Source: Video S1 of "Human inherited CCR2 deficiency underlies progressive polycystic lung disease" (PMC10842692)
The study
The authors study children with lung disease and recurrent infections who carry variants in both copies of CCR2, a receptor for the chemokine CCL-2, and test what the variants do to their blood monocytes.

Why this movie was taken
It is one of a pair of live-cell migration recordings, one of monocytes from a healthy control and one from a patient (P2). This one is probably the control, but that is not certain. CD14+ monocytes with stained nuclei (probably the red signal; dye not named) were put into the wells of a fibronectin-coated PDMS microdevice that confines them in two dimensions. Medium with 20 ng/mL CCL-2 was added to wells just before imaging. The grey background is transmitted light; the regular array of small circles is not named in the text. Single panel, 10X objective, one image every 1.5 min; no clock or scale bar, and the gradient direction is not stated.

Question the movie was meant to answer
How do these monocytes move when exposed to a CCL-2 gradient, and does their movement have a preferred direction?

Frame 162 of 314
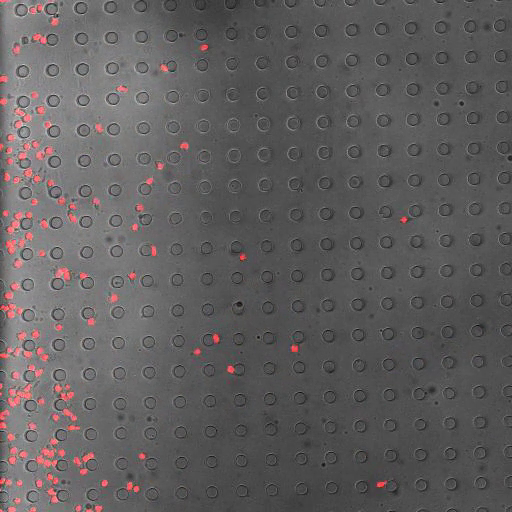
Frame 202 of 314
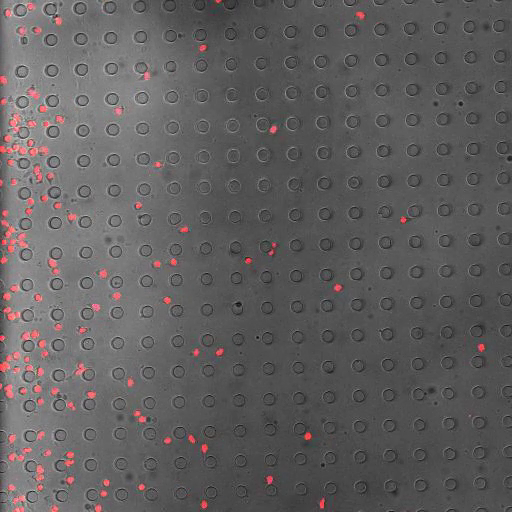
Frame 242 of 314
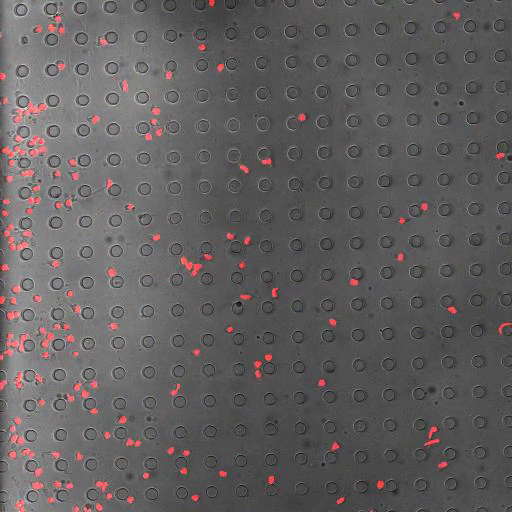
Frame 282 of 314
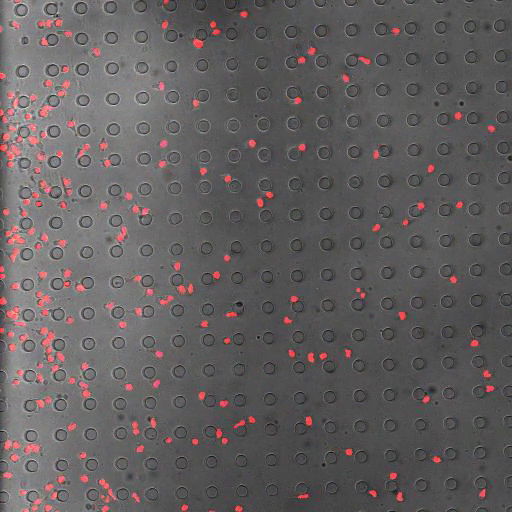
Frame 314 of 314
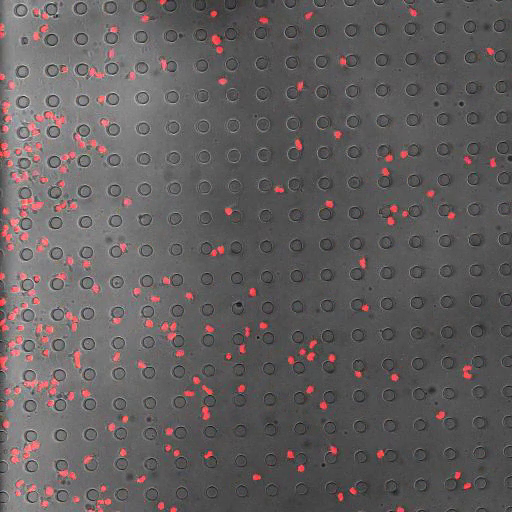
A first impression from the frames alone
Monocytes cross the far field as an abreast cohort, like a travelling band. Frames: around frame 215 several monocytes lie just past mid-field. By frame 224 about eight or nine, spread from the upper to the lower end, sit within roughly one and a half pillar spacings of the same depth, with the far quarter almost empty apart from one fixed cell and a stray. By frame 233 the line is further out and more ragged. Cells released one at a time as persistent random walkers should give a graded tail rather than a line. Established knowledge: in other systems, cells that take up their attractant can steepen it locally and travel as a band, and CCR2 internalises CCL-2. Inference: the band could mark a self-generated gradient, arrival of a diffusing gradient, or a burst of release from the crowd. With so few cells, chance alignment remains possible.

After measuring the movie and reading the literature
Monocytes briefly line up, then spread apart
In one movie, ten white blood cells moving into an open chamber drew level with one another for about a quarter of an hour, but the earlier cells were overtaken by later ones and the line soon broke up, so it does not behave like a lasting travelling band, although why they met so neatly is not settled.

The experiments that would settle the cause are missing: CCL-2 was not imaged, and there is no movie with uniform CCL-2 or blocked uptake. What follows is one event in one movie.

The first reader saw monocytes abreast in the far half of the chamber and thought of a travelling band. The line is real. At frame 222 ten mobile nuclei, spread over the height of the field, lie within 50 pixels of depth, with one cell in the next 100 pixels (images). Drift, brightness steps and repeated frames do not explain it.

It is not kept up. The number of cohort cells within 50 pixels is 4 of 7 at frame 213, 8 of 8 at 219, 10 of 10 at 222, 7 of 9 at 228 and 5 of 9 at 234: about a quarter of an hour of tight alignment. Of 21 pairs followed from frame 216 to 231, 15 changed order, so later cells passed earlier ones. Where upstream paths could be traced (5-8 cells), crossings were spread by 7-8 frames. Neighbours did not match speeds (p=0.31), and a denser stream continues behind. Choosing the cohort at its tightest exaggerates the convergence, but a maintained band should still not disperse so soon.

Chance alone is not a comfortable answer. Shifting tracks in time produces a line this clean anywhere in the movie in 3.6% of trials; contrast tests within the window give p<0.03, while count tests based on resampled paths give 0.06-0.16. Crossing bursts are unusual at one of six depths. A joint acceleration at frames 221-226 was not significant (p=0.14).

The setting may help. Cells wander until about frame 170 in mid-field and 188 near the crowd, then head outward. The lag favours a signal arriving from the far side, but its 95% interval (-6 to 33 frames) includes zero. I infer that cells began directed movement over a limited period and met because their speeds differed, perhaps helped by that shared timing.

The probable patient movie has no line above chance (p about 0.5), and few cells in its best lines were moving outward. With one movie per condition this cannot be assigned to CCR2.

The paper plots only pooled angles for this experiment (Figure 4F); Figures S4 and S5, tied to Figure 4, show no migration data. The nearest known result is the propagating front of macrophages depleting C5a, and CCL2 uptake by CCR2 is known. A maintained band is not supported; a weak, brief collective effect remains possible.

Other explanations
1) Shared timing: partly synchronous release or response as the gradient arrived (about 13%). For: outward motion begins within a limited period; p=0.036. Against: crossings at x=200 and 250 show no burst (p=0.92, 0.96).
2) Brief local co-ordination near x=300-350 (about 11%). For: tightest timing there (SD 1.7 frames, n=9). Against: synchrony p=0.31, acceleration p=0.14.
3) Self-generated CCL-2 gradient with a front wave (about 8%). For: CCR2 takes up CCL2 in migrating monocytes; front waves are a known sign; rarity p=0.036; not seen in the probable patient movie. Against: width not maintained, 15 of 21 pairs swap order, no synchrony, no trough moving behind. No tracer or blocked-uptake test, so not excluded.
4) Flow, stage or display artefact (about 3%). Against: stable registration, fixed cells stay put, cells differ in speed and direction.

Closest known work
PMC13061319 (passages opened), the nearest: macrophages deplete C5a and move as a coherent front wave, in uniform C5a and in an imposed gradient. Same: myeloid cells leaving a reservoir toward an attractant they can consume. Differs: C5a, macrophages, ligand imaged, a quantified propagating wave. What is left here is one short-lived line of 10 monocytes with CCL-2, without evidence of the mechanism.
PMC3355119 (passages opened): CCR2 takes up CCL2 in single monocytes migrating to a pipette; no band in passages read.
PMC9395945 (passages opened): dendritic cells move persistently in stable CCL19 gradients.
Alanko et al. 2023 (CCR7 as sensor and sink) seen only in a reference list, not opened.

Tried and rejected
My first draft called the patient movie's line scores equally high; the jitter null shows they are at chance level while the main movie's is not, so that argument is withdrawn. Speed of successive crossers: no trend, rho=-0.07, p=0.66. Per-depth change points in the patient movie are unstable (bootstrap 155-239), so onset order is not compared between movies. Speeds not converted to micrometres, as no pixel size is given. Tracks fragment in the crowd, so upstream launch times exist for only 5-8 of the 10 cells. Which movie is the control is inferred from the stronger outward bias.

